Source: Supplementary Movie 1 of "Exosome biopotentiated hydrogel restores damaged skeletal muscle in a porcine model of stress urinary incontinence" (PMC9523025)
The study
The authors prepare a purified extracellular vesicle product (PEP) from the medium of human platelets. They characterise the vesicles, then test them on human muscle myoblasts in culture and, carried in hydrogels, in rat and pig models of muscle injury.

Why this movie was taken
It is part of the basic characterisation of the vesicles, following them by live microscopy with cultured cells. The cells are human umbilical vein endothelial cells (HUVECs). The vesicles were labelled with PKH26, a lipid membrane dye, presumably the red signal; the grey image appears to be transmitted light and shows the cells. The methods describe HUVECs cultured with labelled vesicles for 18 h and imaged on an LSM 780 confocal microscope. Single panel; printed scale bar 20 µm. The first frame is black apart from the scale bar. No clock is printed; the frame interval, and whether the movie spans the 18 h, are not stated. No untreated or dye-only control is shown in the frames supplied.

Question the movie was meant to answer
Where is the labelled vesicle signal relative to the cells, and does its amount, position or movement change during the recording?

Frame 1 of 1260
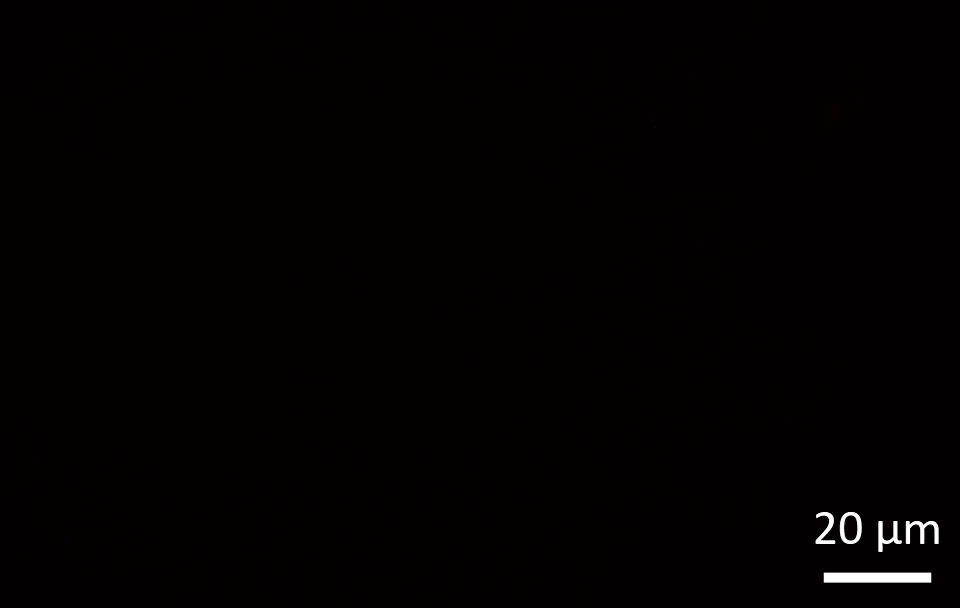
Human umbilical vein endothelial cells, the lining cells of a vein, are being cultured with platelet-derived extracellular vesicles whose membranes carry the lipid dye PKH26. Endothelial cells are active endocytic cells that meet platelet products in blood. In other work, platelet vesicles bind their surface through exposed phosphatidylserine and adhesion proteins. They are then taken up mainly by endocytosis, and motors on microtubules carry the endosomes toward late endosomes and lysosomes near the nucleus; some vesicles may instead fuse with a cell membrane and release their cargo.

The experiment asks whether PKH26 signal stays outside, sticks to the surface or collects inside the cells, and whether it moves or builds up. Single vesicles are mostly below the resolution of light microscopy, so a visible spot would probably be a cluster or a loaded endosome. PKH26 reports lipid, not intact vesicles: it can form dye particles of its own or pass into cell membranes, and in one test much of the dye was not on vesicles at all [PMC8741769]. No dye-only control is shown.

The cells have gathered no visible PKH26 spots yet; only a faint, even glow fills the field, which could be dilute unbound label or camera background. Transmitted light is not displayed, so the state of the cells is unknown. The frame may be a genuine low-signal start, but one image is a weak baseline.

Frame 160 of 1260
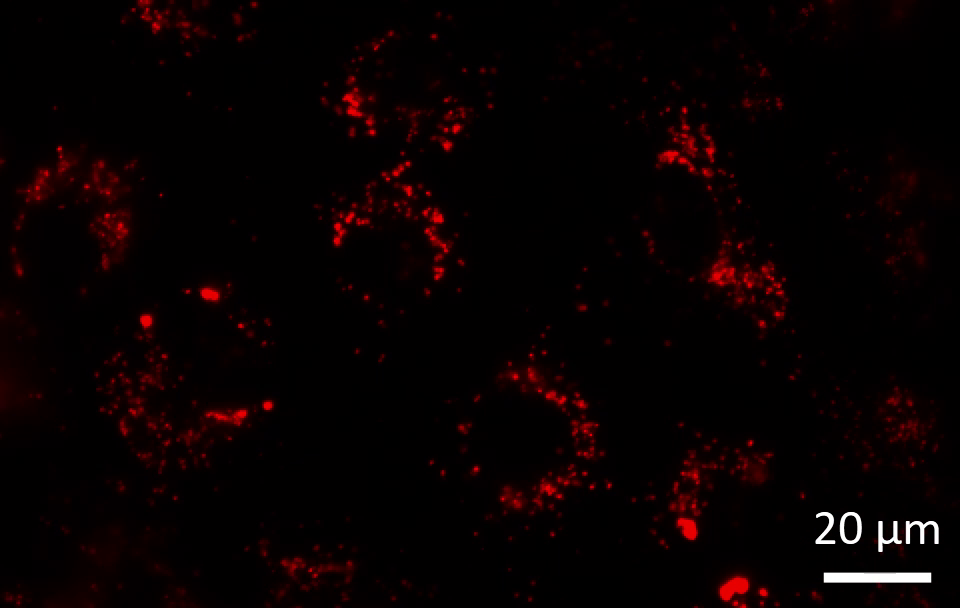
The endothelial cells are probably endocytosing labelled vesicles and gathering them around their nuclei. PKH26 first shows as faint, scattered spots, then brightens and collects into crescents and rings around dark ovals 15-20 µm wide. That size fits HUVEC nuclei, so the label seems to lie in perinuclear cytoplasm and to be excluded from the nucleus. The spots are probably loaded endosomes and lysosomes, which in other cells dynein carries inward along microtubules. The label stays punctate rather than outlining the cells, which argues against wholesale dye transfer into plasma membranes, though in other cells PKH26 dye particles were taken up and looked the same as labelled vesicles [PMC12087298].

Between frames 37 and 40 the labelled cells lurch: a bright clump jumps 33 µm, against about 1-6 µm in comparable steps afterwards, and an unlabelled space opens, while spots in a cell beside that space move much less. Unequal jumps suggest a recoiling cell sheet rather than a moved stage, although a pause in recording is possible. Label then moves back into the space, so the cells are probably migrating. The few clumps several micrometres wide are probably vesicle or dye aggregates, and whether they are inside cells is unclear.

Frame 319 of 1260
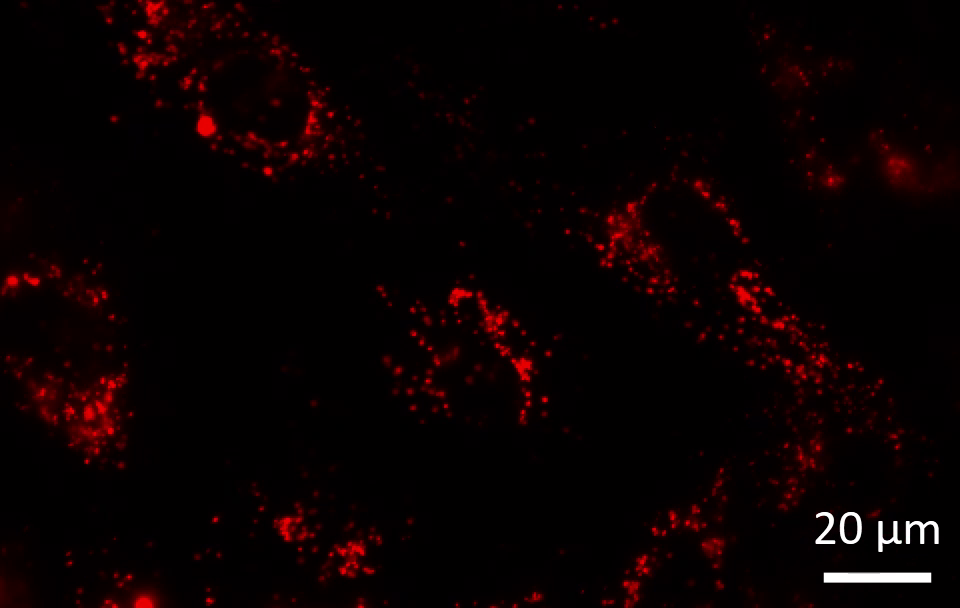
The endothelial cells keep crawling and changing shape while carrying their PKH26 load with them, which is what internalised cargo should do. One cell enters from the upper edge with a clump several micrometres wide, and through the rest of the interval that clump stays beside the cell's dark nuclear area as its smaller spots spread into a near-complete ring. A neighbouring cell likewise keeps its two clumps along one side of its nuclear area for much of the interval. This answers part of the earlier uncertainty: at least these clumps are bound to cells rather than lying on the dish, though they could be stuck to the surface or engulfed.

Near the centre, the spots of two cells press together and part again, and the central cell's label then alternates between ring and crescent, so perinuclear placement is dynamic. Beside an elongated nucleus the spots stretch into a long trail, in which a second cell may share.

The cells are still accumulating label, only more slowly. Field signal rises by about 15%, the two-clump cell gains about 50% and the central cell about 20%, at unchanged sharpness, whereas the upper cell shows no lasting gain. Continued uptake is the likeliest reason, although neighbours entering the measured area could add some.

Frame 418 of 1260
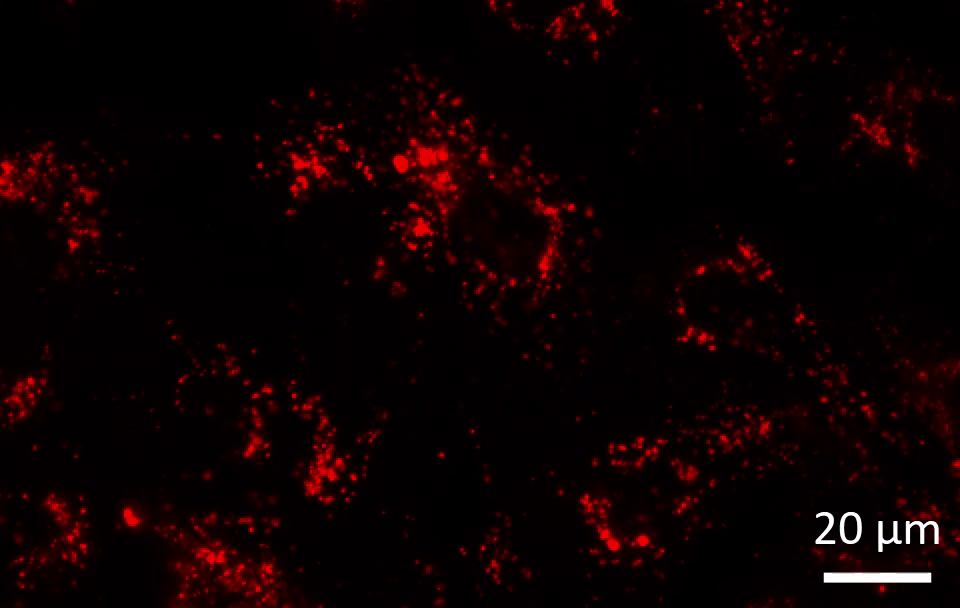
The clump-bearing endothelial cell migrates about 50 µm toward the central cell, and its PKH26 load travels with it around the moving dark nuclear area. By the middle of the interval the two cells' spots intermingle, so the cells are probably touching or overlapping. Afterwards, a separate group of spots lies beyond the clumps; it may be the central cell slipping past, but without cell outlines, neither the ownership of these spots nor any transfer between cells can be settled.

The single clump becomes a bright group of several bodies behind the advancing nucleus. This probably reflects late endosomes and lysosomes gathering near the centrosome, perhaps with some fusion, although overlap with the other cell could contribute.

The elongated cell's label becomes a compact ring while much of the trail separates from it, so a neighbour probably did share that trail. Field signal climbs by about 30% until shortly before frame 400, then levels off. More labelled cells come into view, and the central cell gains only slightly before the overlap, so the climb probably owes more to arriving cells than to fresh uptake.

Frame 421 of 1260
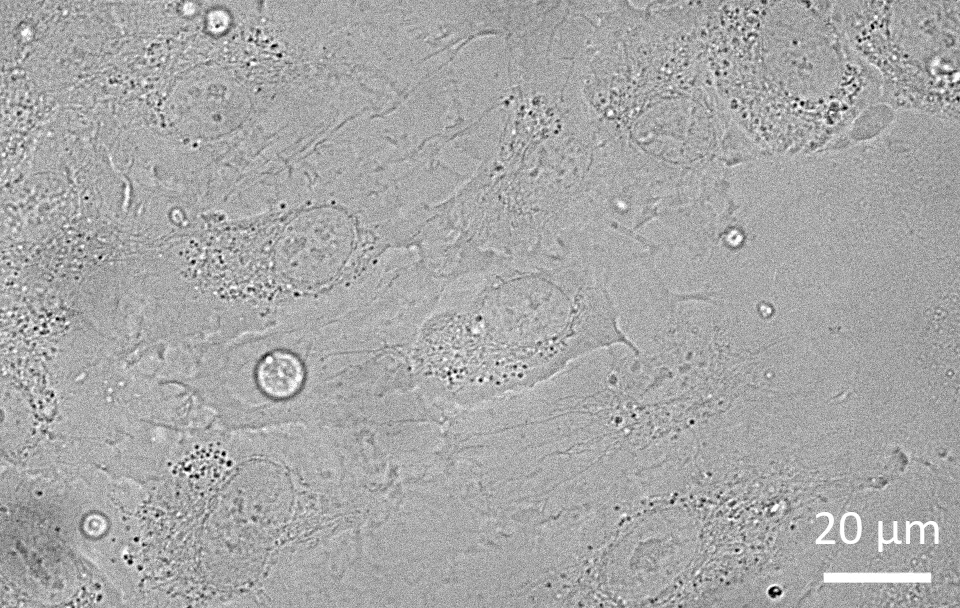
The endothelial cells are flat, well spread and apparently viable, with thin edges and open space between some of them, which leaves room for the crawling inferred earlier. The movie has switched from PKH26 to transmitted light, so the vanished label is not loss or degradation. The nuclei do not line up with the previous PKH26 rings, and the switch falls one third of the way through, so the recording has probably restarted from its beginning in this channel.

The oval nuclei, with visible nucleoli, measure about 16-18 µm, supporting the reading of the dark ovals as nuclei. Dense granules crowd beside or around them, much as the label later did. These are probably lysosomes, late endosomes and lipid droplets. If this is the early time point, the granules were there before most label accumulated: they may include its destination, but cannot themselves be counted as vesicles. Only an overlay could test whether PKH26 enters them.

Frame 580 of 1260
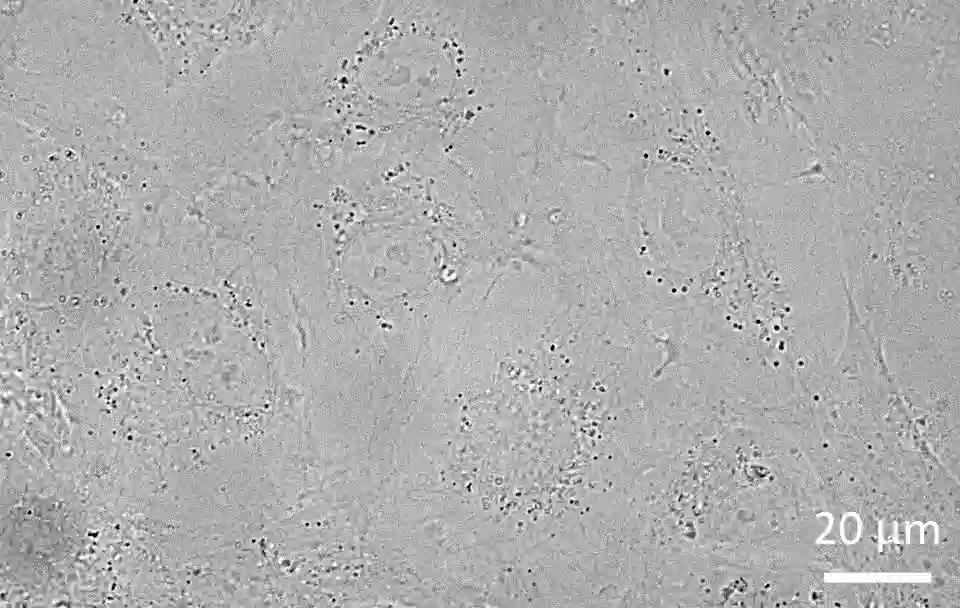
The endothelial sheet recoils, then spreads back. Between frames 457 and 460 the cells near the centre of the view jump about 30-50 µm toward the crowded side, leaving taut threads and a nearly empty space, while cells farther along that side and opposite move about 15 µm or less. The unequal jumps and the threads suggest that a tensed sheet lost its grip, its actomyosin pulling the cells back; a pause in recording could exaggerate the speed. Thin, ruffled edges then border the gap, and nuclei with their granules reoccupy it by about frame 540, probably through actin-driven lamellipodia and cells entering from outside the view. This supports the migration inferred from the moving PKH26 rings.

The granules stay with their cells and rearrange from dense crowds beside the nuclei to looser arcs or rings around nuclei about 20 µm wide. Their typical size hardly changes, about 0.6 µm at both ends, so late endosomes, lysosomes and lipid droplets have probably spread out as the cells flatten rather than fused or grown. If this channel replays the same period, these rings match the layout of the label, but not its identity.

Refractile bodies about 7 to 15 µm wide come and go. The larger are probably detached, dying cells and the smaller fragments, while the attached cells look healthy.

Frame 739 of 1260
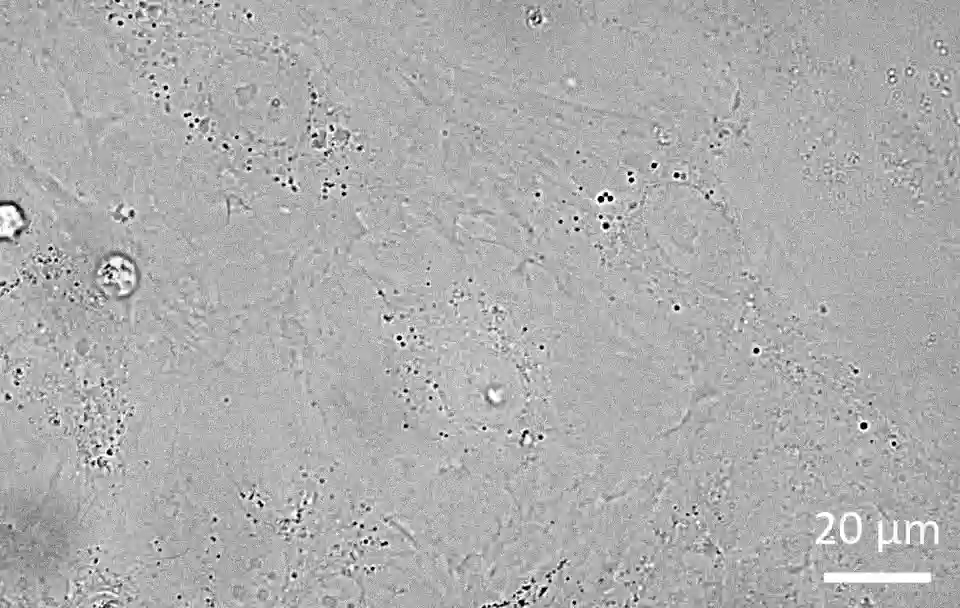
The endothelial cells keep crawling as a loose, very flat layer, and their granules keep moving with them. One cell turns coarse and grainy around its nucleus, as if thickening, and withdraws by about frame 625. Its upper neighbour slides down against the central cell, so that a ridge-like border stands between them, and later moves away. Thin processes and edges reappear at the same time and then become less conspicuous, so gap closure is not steady; cells probably still slide past or under one another. Fine parallel lines between nuclei late on may be actin bundles in well-spread cells.

In the cell with the longest granule trail, sparse dark bodies, some over 1 µm wide, end mostly along one side of the nucleus. This probably reflects transport along microtubules as the cell turns, and fusion or lipid-droplet growth could explain the larger ones. The central cell carries a refractile particle about 3-4 µm wide that stays with it, so it is attached or engulfed, but is not identifiable as vesicles.

Most drifting round bodies here are only about 7-8 µm wide and are more likely apoptotic fragments or shrunken dead cells than intact detached HUVECs; a lobed one about 12 µm wide passes briefly.

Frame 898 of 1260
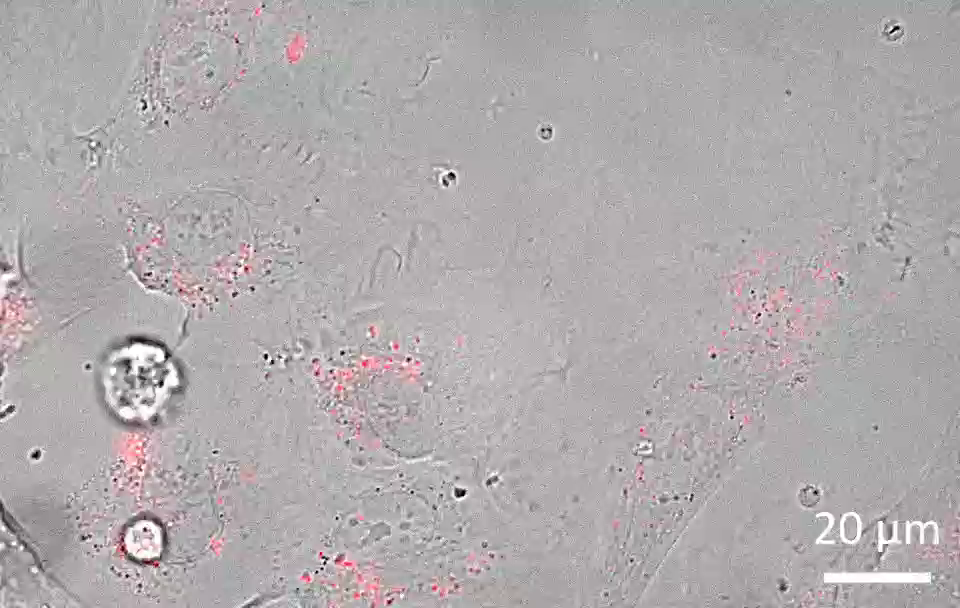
The endothelial cells accumulate PKH26 in the granule-rich cytoplasm around their nuclei, probably by endocytosing vesicles and sorting them into late endosomes and lysosomes. First the transmitted-light sequence ends: two cells slide past each other, and a spindly cell's long process thins to strands. The recording then restarts as an overlay, whose grey image repeats the earlier sequence. Label is almost absent at first, then brightens. Before the replayed recoil, one cell stays nearly in place, and spots fill the crescent beside its nucleus where granules already sat before the label was visible. When the sheet recoils between frames 877 and 880, the label goes with the cells.

Nuclei remain dark and cell margins are not outlined, confirming the perinuclear reading of the rings. Spots lie among the dark granules, but many granules lack label, so they are a mixed population or only some receive cargo. The open ground left by the recoil stays nearly clear of label, which argues against simple settling on the dish, although a single plane cannot exclude surface-bound label.

Two refractile bodies about 12 and 15 µm wide are large enough to be whole rounded, possibly dying cells, unlike most of the earlier 7 µm bodies.

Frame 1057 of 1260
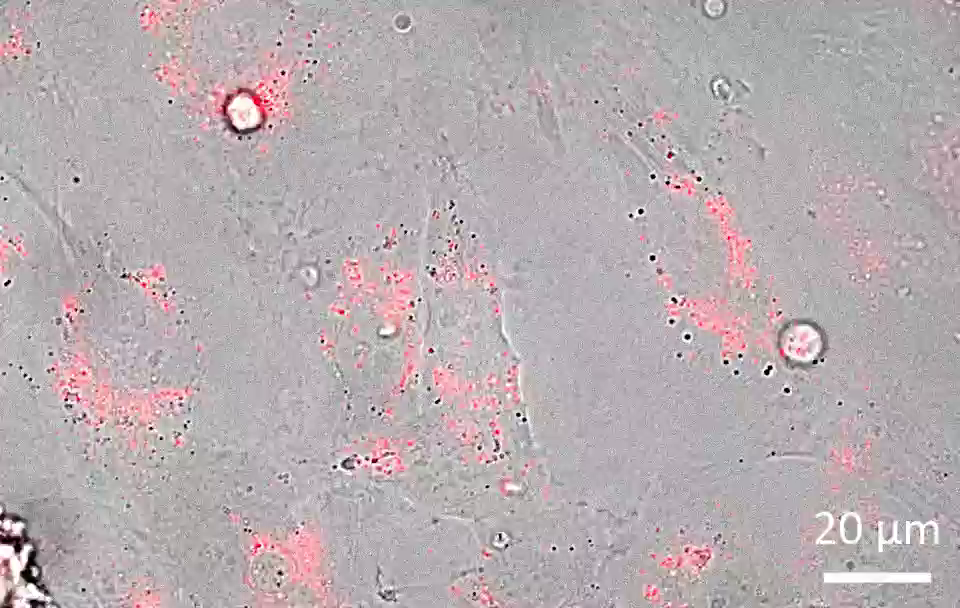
The endothelial cells go on loading PKH26 into their perinuclear granules: spots that were sparse become dense crescents and rings, and the labelled area grows steeply through the first half of this interval. It then nearly levels off across the field, but cells followed in the PKH26 pass of the same period keep gaining: the two-clump cell and the elongated cell each rise by roughly 45% after the first third, the latter partly through sharper focus. Uptake is probably slowing rather than finished. More labelled cells also crawl into the once-open ground, so total signal overstates uptake per cell.

In the elongated cell, label runs along one side of the nucleus, gathers mainly at its two poles, then forms a trail again, probably as motors rearrange late endosomes and lysosomes while the cell reshapes. A neighbour with label ringed around a coarse, thickened centre withdraws, and another cell presses against the central one. Once a ridge-like border stands between them, their label lies in separate groups on each side, giving no sign of obvious transfer.

Many dark granules at the margins of the label remain unlabelled, and are probably lipid droplets or endosomes that received little cargo. A refractile body about 8 µm wide drifts across the upper cell's label along a different path from that cell's bright clump, so it is probably debris resting on the cell.

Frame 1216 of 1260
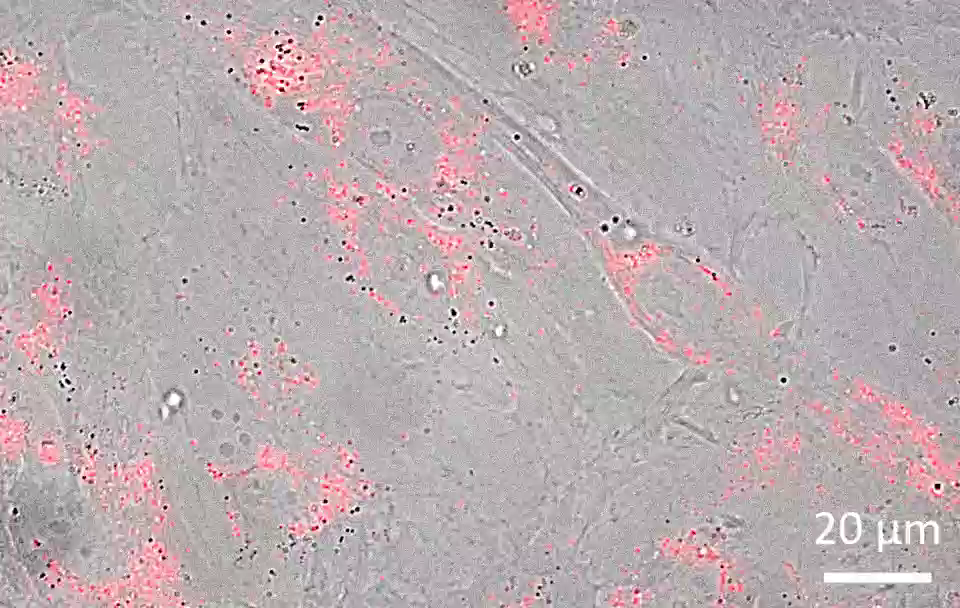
The endothelial cells carry and rearrange the label they hold while still gaining slowly. Signal across the field rises by about 30%, partly because more labelled cells come into view, but in the PKH26 pass of the same period the central cell gains about a quarter and the two-clump cell about a third, while the upper cell stays about level. Two cells that had been pressed together separate early, each keeping its own perinuclear label, which again gives no sign of bulk transfer. The upper cell then crawls in until its spots meet the central cell's. Two separate nuclei show that this is contact or overlap between cells, though the spots between them cannot be assigned.

Behind the upper cell's nucleus, label and dark granules pack into a cluster about 15 µm wide, probably late endosomes and lysosomes near the centrosome. A spindle-shaped outline with a long process forms around the elongated cell's nucleus, and label runs along both sides of that nucleus as it narrows. The outline may belong to this cell or to a second, sparsely labelled cell lying across it. The former trail ends as a separate group, supporting its assignment to a neighbour.

The refractile body leaves the upper cell early while label stays behind, as expected of loosely attached debris.

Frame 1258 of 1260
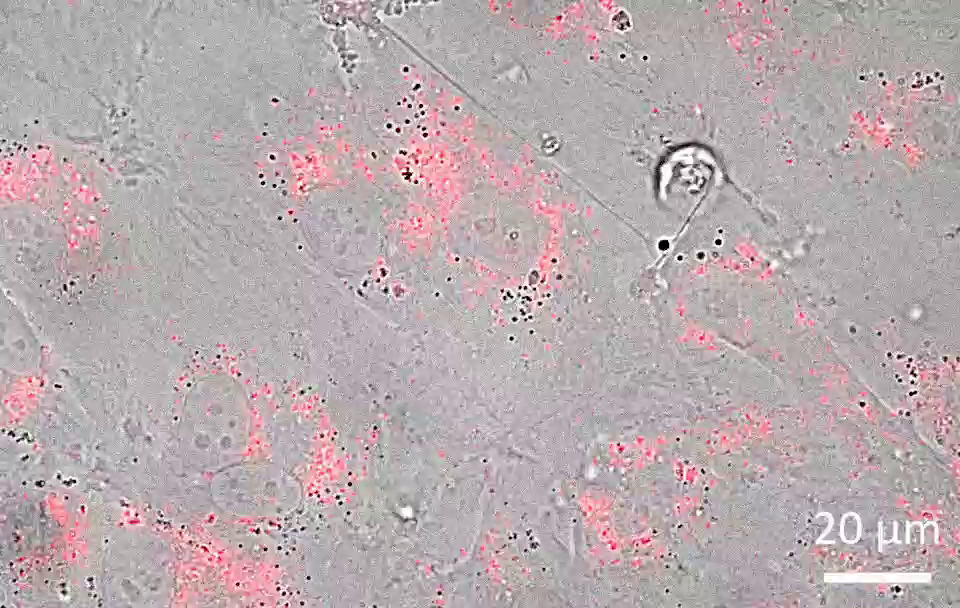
The upper endothelial cell slides past the central one, moving its nucleus about 25 µm while the central nucleus shifts aside, until the two lie side by side. This supports the earlier suggestion that the central cell slipped past. The upper cell's PKH26 cluster travels behind its nucleus, then loosens as spots form a fuller ring, probably as motors redistribute late endosomes and lysosomes. Their label now merges between the nuclei, so its ownership or any exchange remains unresolved. Overall label shows no clear further rise in this short stretch.

The long process thins to a fine strand, and its granule-bearing junction shrinks to a small node, probably a failing or retracting cell pulling in its adhesions. The elongated cell's labelled nucleus stays broad as this happens, so the spindle outline was probably at least partly another, sparsely labelled cell lying across it. A rounded body about 12 µm wide appears against the strands only at the very end. Similar bodies drift through shortly before, so it is more likely a floating, dying cell than the rounded remains of the process-bearing one.

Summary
The human umbilical vein endothelial cells probably endocytose PKH26-labelled platelet vesicles and carry them to late endosomes and lysosomes beside the nucleus, while the cells themselves crawl. The movie shows one period three times: PKH26 (frames 1–420), transmitted light (421–840) and overlay (841–1260). The grey image of the overlay repeats the transmitted-light frames, and its label repeats the PKH26 frames. No clock is printed, so real durations are unknown.

The cells start with almost no visible label. Early on the sheet abruptly recoils, cells near the centre jumping about 30–50 µm within three frames (37–40, 457–460, 877–880) and taking their label with them; others move much less. It then spreads back over the open ground. By about frame 160 spots fill crescents and rings around dark nuclei. Afterwards label rises more slowly while the cells move and rearrange what they hold, so uptake may be slowing or partly balanced by loss. Late on, one cell slides past another with its label (319–418, 1057–1258), and a thin process shrinks to strands.

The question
Partly answered. The overlay places PKH26 in granule-rich perinuclear cytoplasm, outside the nuclei and without outlining cell margins (frames 898–1258). Its amount rises steeply from nearly none (1–160). Field signal then grows by roughly another 45% by the end, partly from labelled cells entering. Followed cells differ: one gains about 50% (163–307), the central one about a quarter (241–361), and the upper one stays about level. Label positions change as spots travel with crawling and recoiling cells and regroup around nuclei.

These patterns favour internalisation, but a single plane cannot exclude surface-bound label. Without a dye-only control, PKH26 cannot be equated with intact vesicles; dye particles alone can enter cells and look the same [PMC12087298]. Neither an endocytic route, lysosomal delivery nor cargo release is shown, and the missing clock prevents a rate.

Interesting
1. Only about half of the dark granules within the labelled zones coincide with PKH26, and unlabelled ones often lie at its margins (frames 1057, 1258). Granules were there before most label, and their typical size stays near 0.6 µm. The unlabelled ones may be lipid droplets or compartments that receive little cargo. The separation is fairly clear, the identity uncertain. Staining for neutral lipid and LAMP1, with and without vesicles, would test this.

2. Label gain slows but does not simply stop, and it differs between cells. Vesicles may run low, uptake may saturate, or breakdown and dilution may oppose it. Confidence is moderate, because neighbours, focus, bleaching and display saturation affect the measure. Adding fresh vesicles in another dye midway, with calibrated per-cell measurement, would separate these.

3. The sheet recoils abruptly, then re-covers the gap. Unequal jumps and stretched threads favour released tension over a stage shift, but a recording pause is possible. Time stamps and untreated sheets would show whether this is real, and whether vesicles matter.

4. Two cells pass closely and their labels merge between the nuclei (418, 1258), whereas an earlier pressed pair kept separate groups. The passage is clear, but exchange is unproven. Co-culturing cells loaded with different dyes, with marked membranes and three-dimensional imaging, would test for transfer.

